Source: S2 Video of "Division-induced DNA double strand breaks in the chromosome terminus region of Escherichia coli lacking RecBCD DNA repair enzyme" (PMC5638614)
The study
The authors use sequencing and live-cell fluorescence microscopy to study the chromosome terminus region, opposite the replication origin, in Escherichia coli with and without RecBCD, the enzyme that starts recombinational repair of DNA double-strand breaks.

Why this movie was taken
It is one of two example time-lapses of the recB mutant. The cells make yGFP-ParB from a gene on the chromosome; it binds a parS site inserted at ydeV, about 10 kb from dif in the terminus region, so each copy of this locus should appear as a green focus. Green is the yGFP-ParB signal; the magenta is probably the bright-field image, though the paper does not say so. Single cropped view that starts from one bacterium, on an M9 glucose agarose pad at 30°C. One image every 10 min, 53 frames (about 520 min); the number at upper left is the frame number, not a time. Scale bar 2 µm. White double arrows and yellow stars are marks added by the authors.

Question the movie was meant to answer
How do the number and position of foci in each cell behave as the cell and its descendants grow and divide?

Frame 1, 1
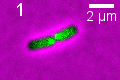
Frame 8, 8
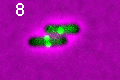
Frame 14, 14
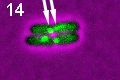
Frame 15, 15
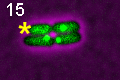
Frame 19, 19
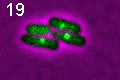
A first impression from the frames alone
In both early sister pairs, the sister that recentres its terminus locus first is the one that loses a copy at its next division. Seen: the upper founder daughter moves its focus off the new pole by frame 2, while the lower keeps it polar until after frame 3. The upper one then makes a focus-free daughter at frame 15 and the lower one does not. Next, the left lower daughter has its focus at midcell by frame 17, while its sister's stays at the new pole through frame 18. The left one makes a focus-free daughter by frame 26 and its sister sorts normally. The notes treat recentring time and loss as separate matters. Inference: early recentring may mark a chromosome that already carries the defect, or one whose replication and segregation run ahead, before any loss is visible. Two pairs agreeing could easily be chance.

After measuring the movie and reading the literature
Early recentring does not reliably predict terminus loss
In 2 of 2 scorable sister pairs of this movie the bacterium whose terminus spot leaves the new pole first later makes a spotless daughter, but the only comparable pair in the five other movies opened does the opposite and fast-recentring cells often lose nothing, so this is most likely ordinary variation matched by chance.

In slowly growing E. coli the terminus is born near the new pole and later moves to midcell. The first reader noticed that, in two sister pairs of this recB movie, the sister that makes this move first is the one that next leaves a daughter without the terminus locus. The test that would settle it, many recB sister pairs with replication markers, cannot be run here, and the one extra pair available went against the claim.

The timing itself is real in 2 of 2 pairs. In the first, the upper focus is at 0.46 of cell length at frame 2, drops to 0.30 at frame 3 and is stably central from frame 4; its sister is central at frame 6. In the second, the left cell is central at frame 17 and the right at frame 19. The early sister makes the focus-free daughter each time, at frames 15 and 26.

Two pairs agreeing in a direction picked afterwards is a coin toss. In S5 (ftsKΔCTer recB) the sister that stays polar through frame 9 loses a copy at frame 16 and the early one does not, making 2 of 3. Four S1 recB cells that lose at their next marked division recentre in about 1, 4, 3 and 2 frames. Two main-movie cells born at frame 24 recentre in one or two frames and sort normally. In tus recB one sister leads by about three frames and neither loses. In dif cells, which have RecB, one sister is at midcell while the other is polar, and both divide normally.

Some measurements lean the other way. In this movie three later cells that lose again also recentre within about a frame, as do two S6 losers within two frames. These lineages have already lost a copy, so they do not test whether timing predicts a first loss. The S5 pair carries an extra ftsK mutation.

The source paper reports the one-sided loss, its inheritance and interruptions, and draws an unidentified scar; the micrographs in Figs 2, 3 and 6 add no usable pair. The follow-up assigns the start to a broken replication fork. The nearest timing study, in RecB+ cells, gives 53 ± 26 min after birth, and the leads of about 20 min fall inside that spread.

Seen: focus positions and fates. Inferred: that recentring order varies for ordinary reasons and matched loss by chance. Cause is untested, and the claim covers only the few cells counted. A weak link in recB alone is not strictly excluded.

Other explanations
1. Early recentring marks a chromosome already carrying the defect: about 5%. For: two pairs here; fast retained cells in S2 and S6. Against: S5 reversed; slow S1 losers; fast non-losers. The follow-up's broken-fork model gives a pre-existing defect but, in the passages read, no recentring time. Untested: no marker of a broken fork.
2. The early sister replicates or segregates ahead, raising the chance of breakage: about 5%. For: centralisation is coupled to origin segregation in RecB+ cells. Against: same counterexamples. Untested: no origin or replisome marker.
3. Pole age sets both: about 2%. The founder's poles are unknown, so pair 1 cannot be checked.
4. Imaging artefact: under 1%. Gain is common to both sisters in a frame and the leads last at least two frames.

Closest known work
PMC5638614 (source; opened, passages): same one-sided inherited loss; no recentring time.
PMC5862497 (opened, passages): same loss, explained by fork breakage and a sigma-replicating chromosome cut at septation; no recentring timing in the passages returned.
PMC10657355 (opened, passages): nearest for timing. In RecB+ cells the terminus moves to midcell in a rapid discrete step, coupled to origin segregation, with large cell-to-cell variation. No recB mutant and no sister-fate comparison in the passages returned.
Left as new: only the suggested link between recentring order and loss, which stands at 2 of 3 pairs and is not established.

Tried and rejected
Single-lineage lags as extra evidence: losers about 1 to 5-6 frames, non-losers about 1 to 5, overlapping. Corrected from the first draft: the S1 cell born at frame 37 (lag about 5) has no marked loss in the frames viewed and is dropped, leaving S1 losers at 1-4 frames. S5 second pair (born frame 16): the lower cell's division gives one daughter with no visible focus at frames 23-25 that shows one again at 26-27, unstarred, so it is not counted as a loss. S5 third pair (born about frame 23): the daughter with the visible focus then loses one copy and the other loses both, so it is not a one-copy discordant pair; counted loosely, neither supports nor refutes the claim. S3 upper-left pair: one sister leads by about three frames by eye, both lose. Birth length is inconsistent between the two main pairs. Fates follow the authors' stars, checked by eye.

